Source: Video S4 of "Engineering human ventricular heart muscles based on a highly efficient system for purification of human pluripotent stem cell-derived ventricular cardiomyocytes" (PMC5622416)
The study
The authors use TALEN editing to place a neomycin-resistance or EGFP marker after the ventricular gene MYL2 in human pluripotent stem cells, differentiate them into cardiomyocytes, select cells with the drug G418 or by EGFP sorting, and test the selected cells alone, with rat heart cells and in engineered tissue.

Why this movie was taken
It is part of the coculture test. It shows an "NN-co-culture": neonatal rat ventricular myocytes (from 1-day-old rats) plated with G418-selected human MYL2-Neo cardiomyocytes. The mixing ratio is 3:1, but the text is unclear about which cell type is in excess. BrdU was added at day 1 to limit growth of non-muscle cells. Single phase-contrast view, with no fluorescent marker, so human and rat cells are not labelled apart. Culture age, frame interval, playback speed and scale are not given; many frames are repeats (about 129 distinct of 341).

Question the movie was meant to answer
Do cells in the mixed culture contract, and if so, where, how regularly, and with what timing relative to one another?

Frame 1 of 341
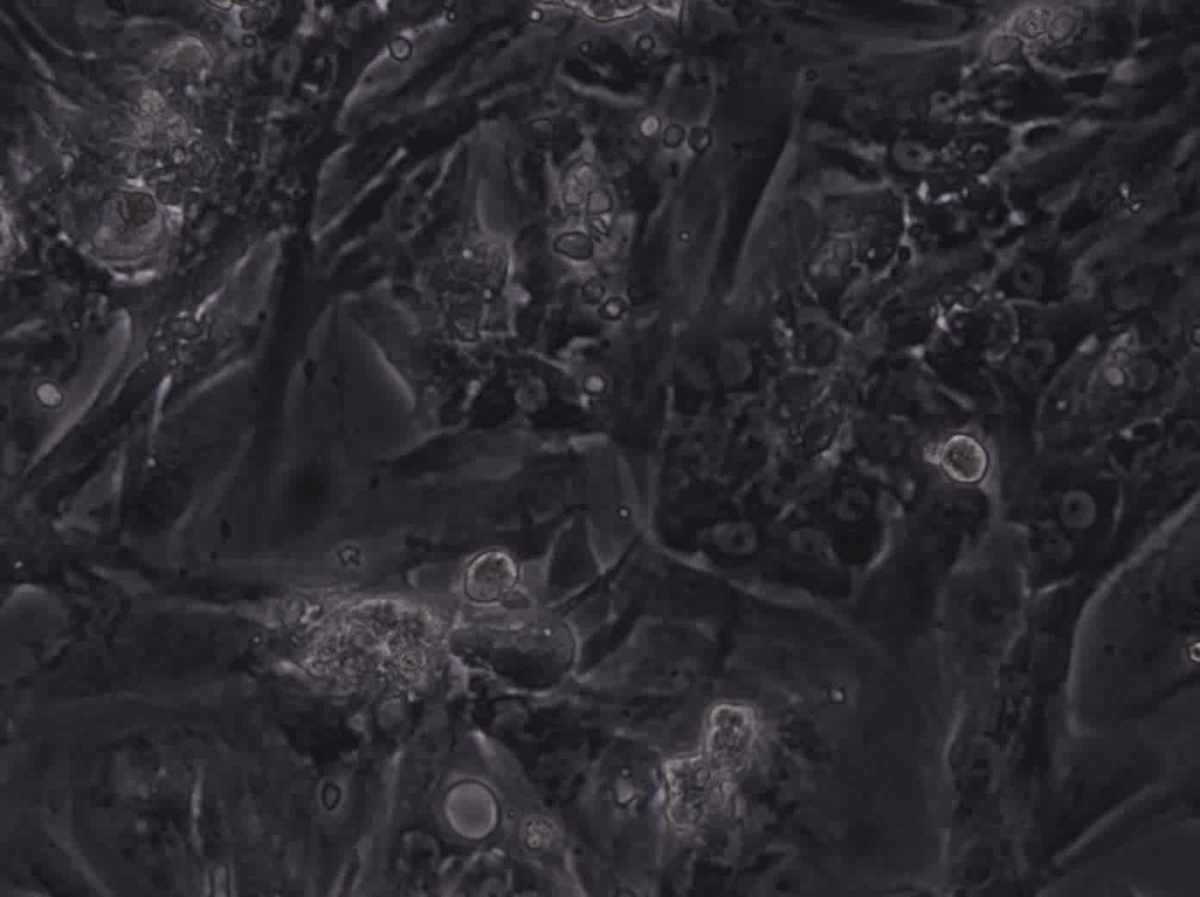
The culture is a crowded, connected layer in which neonatal rat ventricular myocytes and G418-selected human MYL2-Neo cardiomyocytes have attached and spread against one another. Broad, thin cells with sharp phase edges share long borders, while narrower cells run roughly parallel between them. Darker, granular areas hold cells with visible round nuclei. Some of the thin, spread cells are probably fibroblast-like, since BrdU limits the division of non-muscle cells but does not remove them. Nothing in phase contrast separates human from rat. The rounded, refractile cells and granular clumps on top are probably poorly attached or dying cells and debris, which can serve as passive markers of any pull beneath them.

In cardiomyocytes generally, an action potential admits calcium through L-type channels, the sarcoplasmic reticulum releases more, and myosin shortens the sarcomeres until calcium is pumped away. Gap junctions pass the depolarisation to neighbours, so coupled cells beat at one rate, and adhesions carry force into non-beating cells. The movie therefore tests whether this mixture contracts, and whether separate regions share a rhythm.

A single frame cannot show whether the cells are relaxed or shortened. It establishes only that they have the physical contact that coupling would require.

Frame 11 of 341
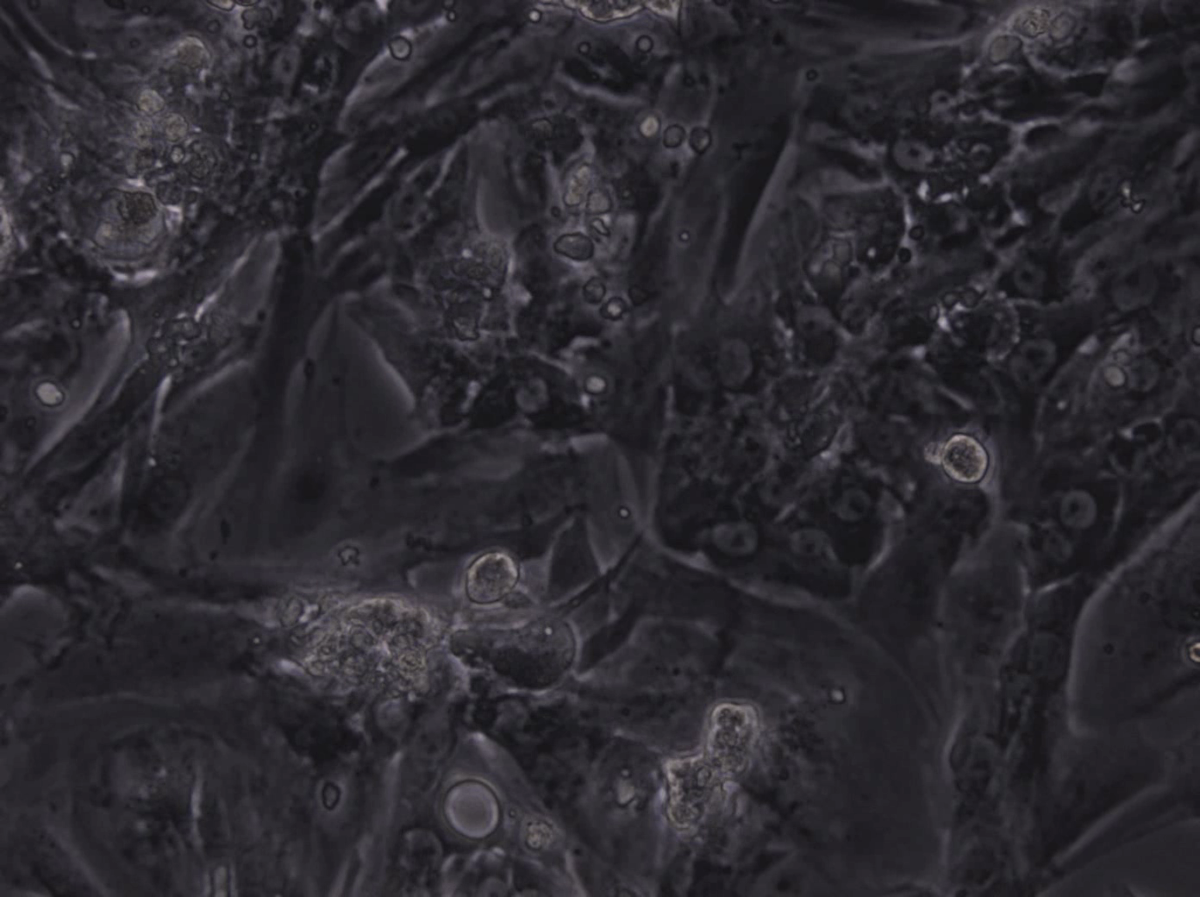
The coculture is relaxing: several cell patches ease outward from their own centres and then settle, so the opening frame had caught the tail of a contraction. The granular, nucleated area above the paired nuclei moves furthest, by roughly 3% of the width of the smooth round body. That body, the pointed cell above it and the upper lobe of the two-lobed clump slide back too, all within the first few frames, and the cells then hold still to the end. The dark strands at the edge of the broad cells do not move, so this is not a shift of the whole field.

Spreading outward from local centres fits sarcomeres lengthening as calcium is pumped away and cross-bridges let go, with stretched neighbours and adhesions pulling each patch back out. Drifting debris would not move attached nuclei and cell borders along with it. Different patches travel in different directions, so each probably holds its own group of shortened myocytes.

The settled positions give a resting state against which a later stroke can be judged. One recovery gives no rate, and nothing here separates rat from human cells.

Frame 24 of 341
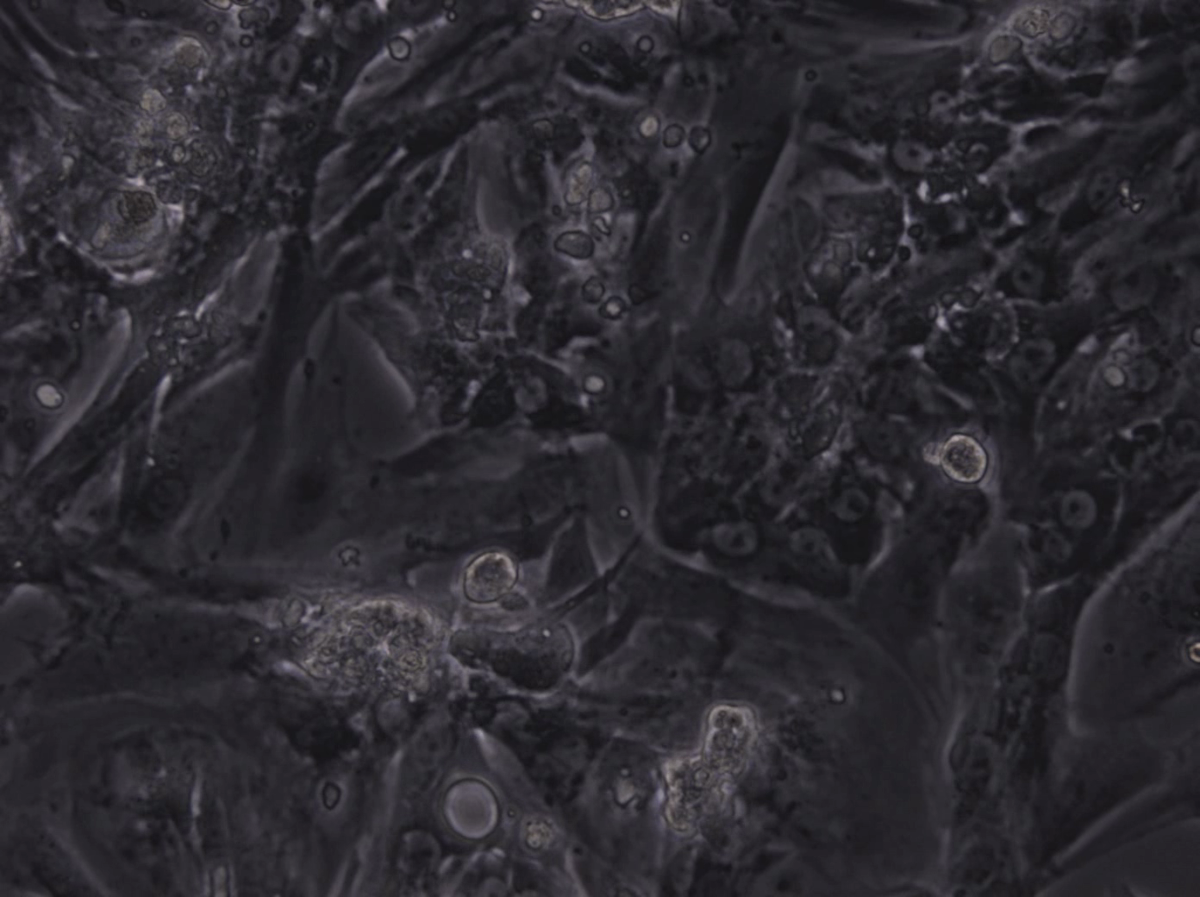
The coculture contracts, and it does so across much of the layer. After resting, several patches begin to draw inward from about frame 15, and by frame 24 they are strongly shortened. Cells on either side of the granular mass around the upper rounded cell are pulled in toward it, in places by about 7% of the width of the smooth round body. The upper lobe of the two-lobed clump moves toward the large dark cell, while the tip of the pointed cell moves the opposite way, toward the clump. Those two opposed movements place a centre of shortening between them.

This convergence is what myosin shortening sarcomeres would produce once calcium rises in connected myocytes: cells at the margin are dragged in, while the middle moves little because it is pulled from both sides. That is why the upper rounded cell itself hardly shifts. The dark strands and the broad cells between patches stay almost still, and are either non-muscle cells or well anchored.

The patches shorten within the same two image updates, so they share the beat at this coarse timing. Electrical coupling or mechanical pull could do this, and neither cell type can be identified.

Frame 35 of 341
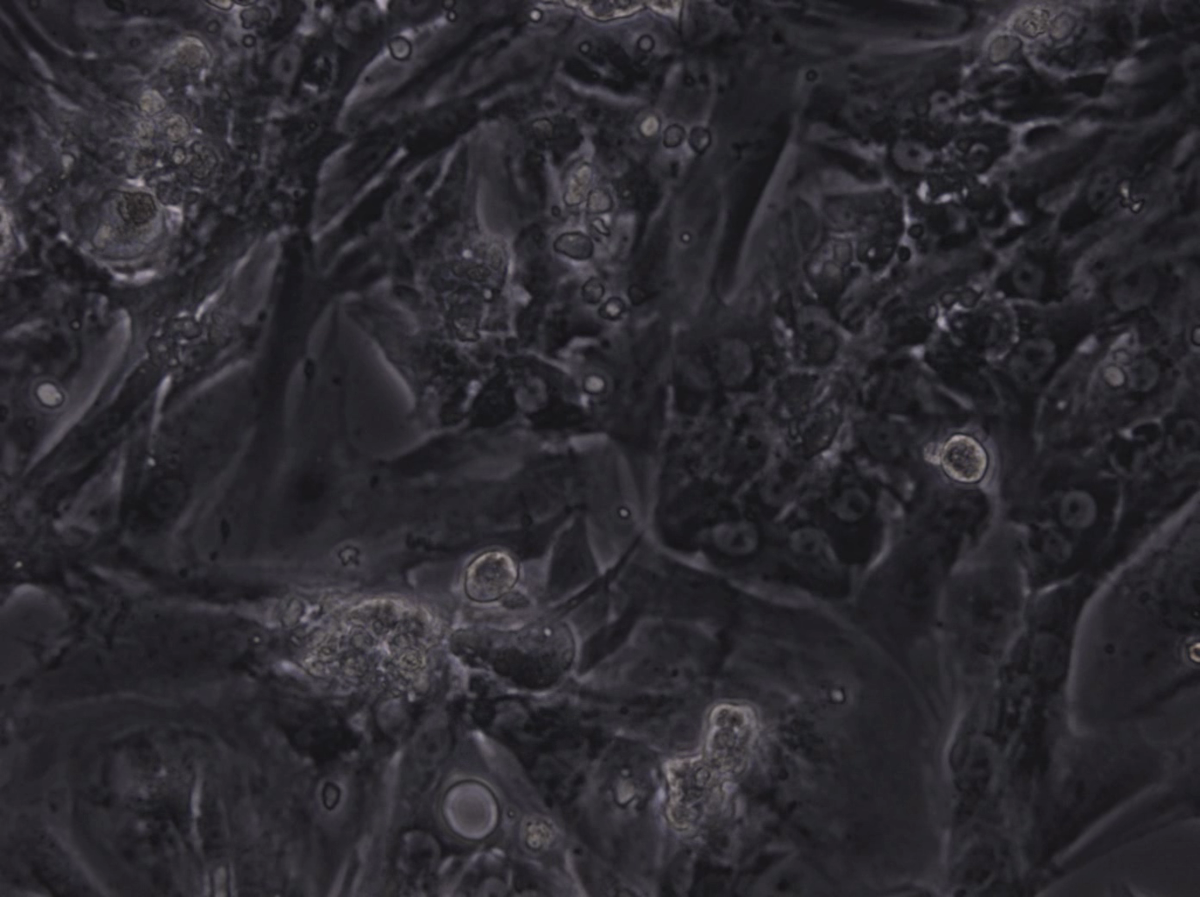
The coculture passes from full shortening into relaxation, and its patches do not recover together. Until frame 34 the cells hold the contracted position. At frame 35 the flanks of the granular mass around the upper rounded cell have almost returned to rest, the pointed cell's tip has nearly followed, and the upper lobe of the two-lobed clump is about two thirds of the way back. The granular, nucleated area above the paired nuclei is still fully displaced, and the smooth round body has moved slightly further than before.

The early patches are therefore clearing calcium and releasing cross-bridges while the late ones remain near peak force. A later action potential reaching those cells, a slower calcium transient or slower myosin would each give this result. Passive neighbours pulled along through elastic contacts could also lag, though the nucleated area draws in toward its own centre and so probably contracts itself.

The broad cells by the curved junction deform little. One beat, sampled about every ten frames, cannot fix the delay, and the lag says nothing yet about which patch is rat or human.

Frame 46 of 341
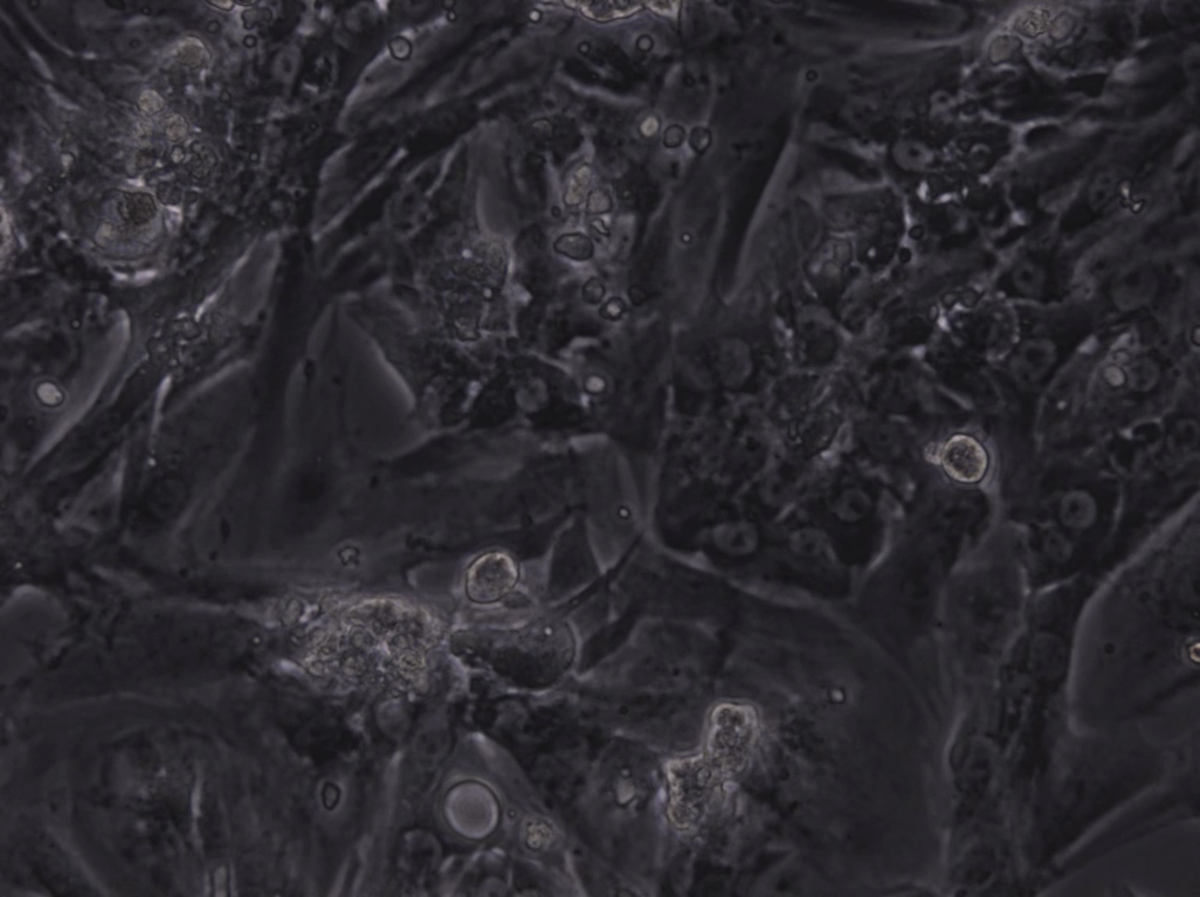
The coculture finishes relaxing, with the early patches ahead of the late ones. By frame 46 the flanks of the granular mass around the upper rounded cell, the two-lobed clump and the rounded cell beside the large dark cell are back at rest. The granular, nucleated area and the smooth round body have recovered well over half of their displacement but keep a remainder, and the granular patch above the centre of the layer also lags.

That order repeats the lag seen at the start of relaxation: myocytes in the late patches still hold some cross-bridge tension after their neighbours have let go. If these patches had merely been dragged by the early ones, they should have followed them back without much delay unless their own attachments are very compliant, so later or slower contraction of their own is the better reading.

The cells return to the positions they held before the stroke, so the beat is elastic and leaves no lasting rearrangement. A single complete cycle of shortening and recovery is now visible; whether it repeats, and how regularly, remains open.

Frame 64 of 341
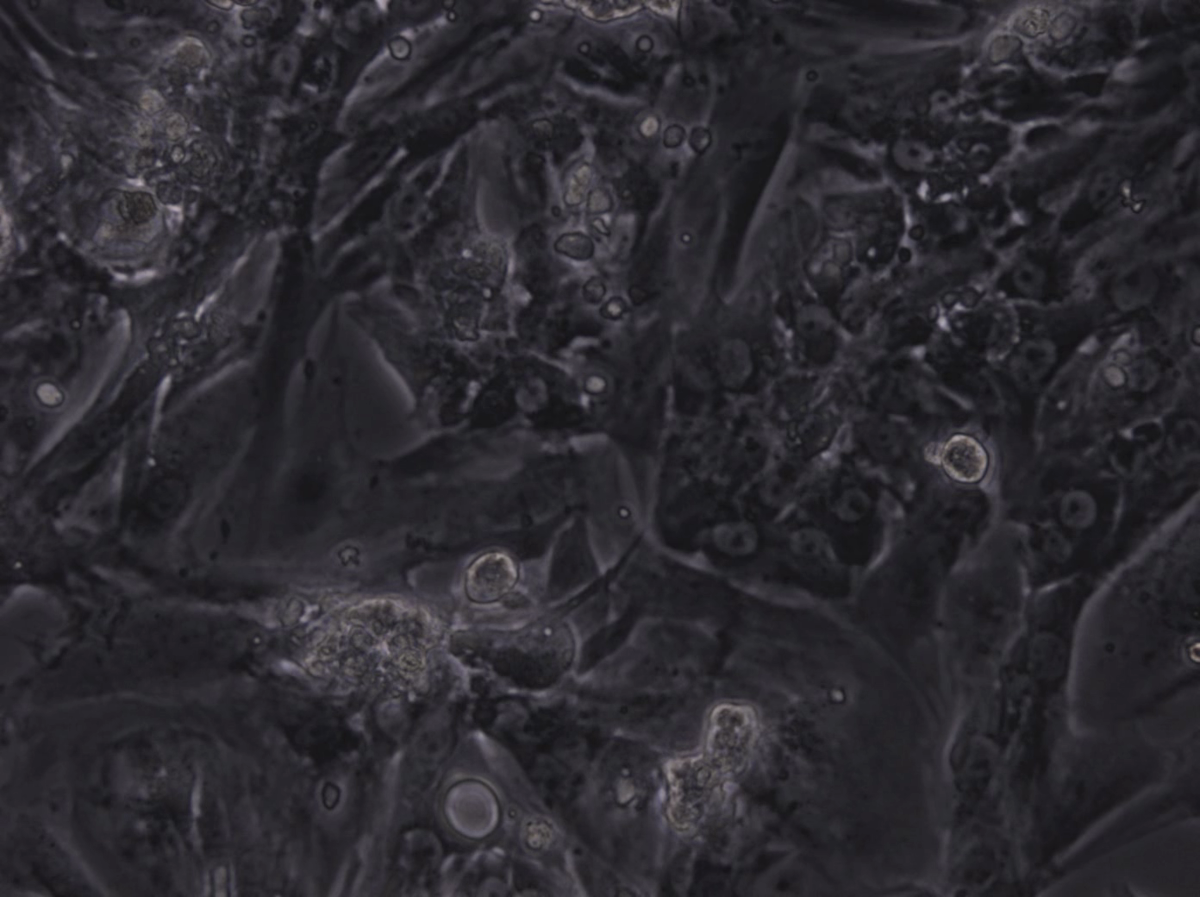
The coculture completes its rest and then starts to shorten again. The last tension in the granular, nucleated area and the smooth round body is gone by frame 53, and all patches sit at their resting positions. From frame 62 the early patches move inward: the flanks of the granular mass around the upper rounded cell, the pointed cell's tip and the upper lobe of the two-lobed clump each reach roughly a fifth to a third of the movement they made in the earlier stroke. The nucleated area and the smooth round body have barely begun.

So the patches that relaxed first also start first, and the late ones are delayed at both ends of the beat. That is harder to explain by slow relaxation alone and favours later activation or slower force development in those cells.

The diastolic pause, with cytosolic calcium low, takes up about one image update here, since tension lingers in one part of the layer almost until another begins. The nuclei and curved junction move little because they lie between active patches.

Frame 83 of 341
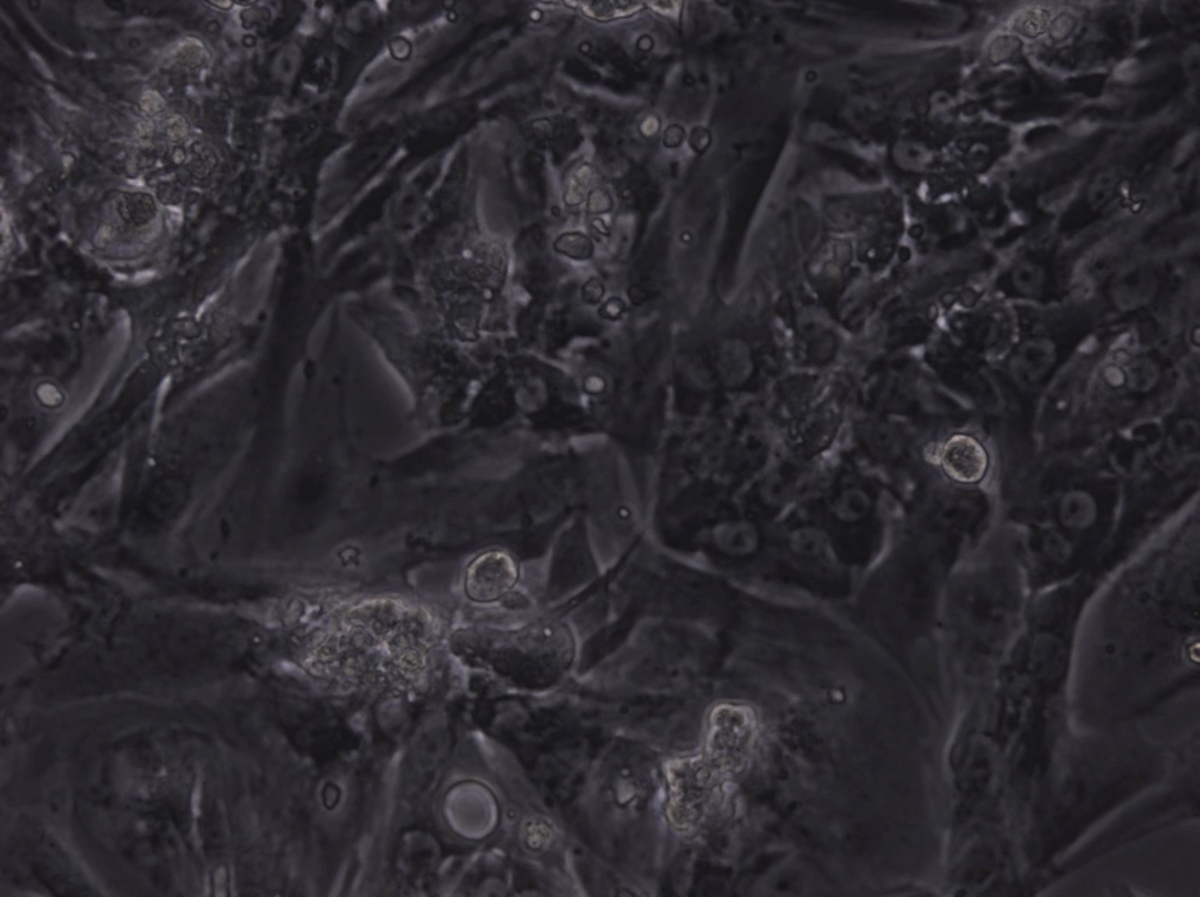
The coculture beats again, with peak shortening from frame 72 to 80, 48 frames after the first peak. The same patches move in the same directions to nearly the same extent: cells draw in around the granular mass of the upper rounded cell, the two-lobed clump and the pointed cell approach each other, and the granular, nucleated area gathers toward its own centre. By frame 83 the early patches have largely recovered, while the nucleated area and the smooth round body are still near their furthest positions.

Such close repetition of direction, size and order fits cardiomyocytes driven by a pacemaker within the connected layer, and rules out loose material rocking in the medium. Myosin shortens the sarcomeres as calcium rises, then elastic attachments restore them.

Neonatal rat cardiomyocytes in another culture beat at about 129 per minute (PMC3440323), but playback speed here is unknown, so 48 frames cannot be turned into a rate. The shared beat shows that the patches are linked somehow. It does not show that rat cells are coupled to human ones.

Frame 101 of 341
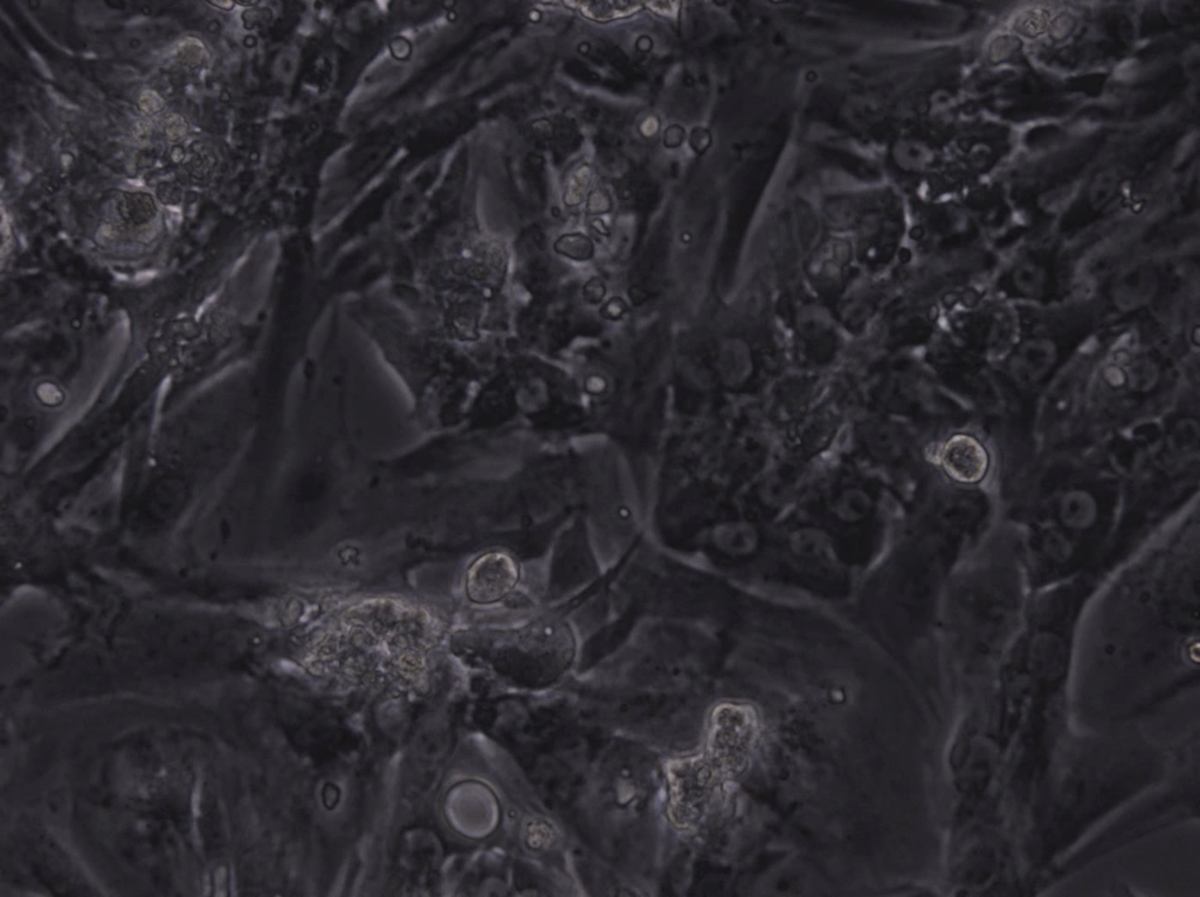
The coculture relaxes fully and comes to rest, again in two steps. By frame 91 the flanks of the granular mass around the upper rounded cell, the two-lobed clump and the dark strand-like cell by the curved junction are back in place. The granular, nucleated area and the smooth round body still hold about a third to a half of their displacement, and they reach rest only by frame 100.

The strand-like cell is a useful gauge of force, because it is stretched between attached cells. It slides toward the large dark cell with each stroke and returns with the early patches, so tension from that contracting group reaches it, whether or not it contracts itself.

The late patches have lagged in both recoveries, which makes a fixed property of those cells or of their connections more likely than a chance delay. Slower calcium removal, later activation or softer attachment remain possible. At rest, with calcium low and few cross-bridges engaged, the positions match those before the beat to within measurement noise.

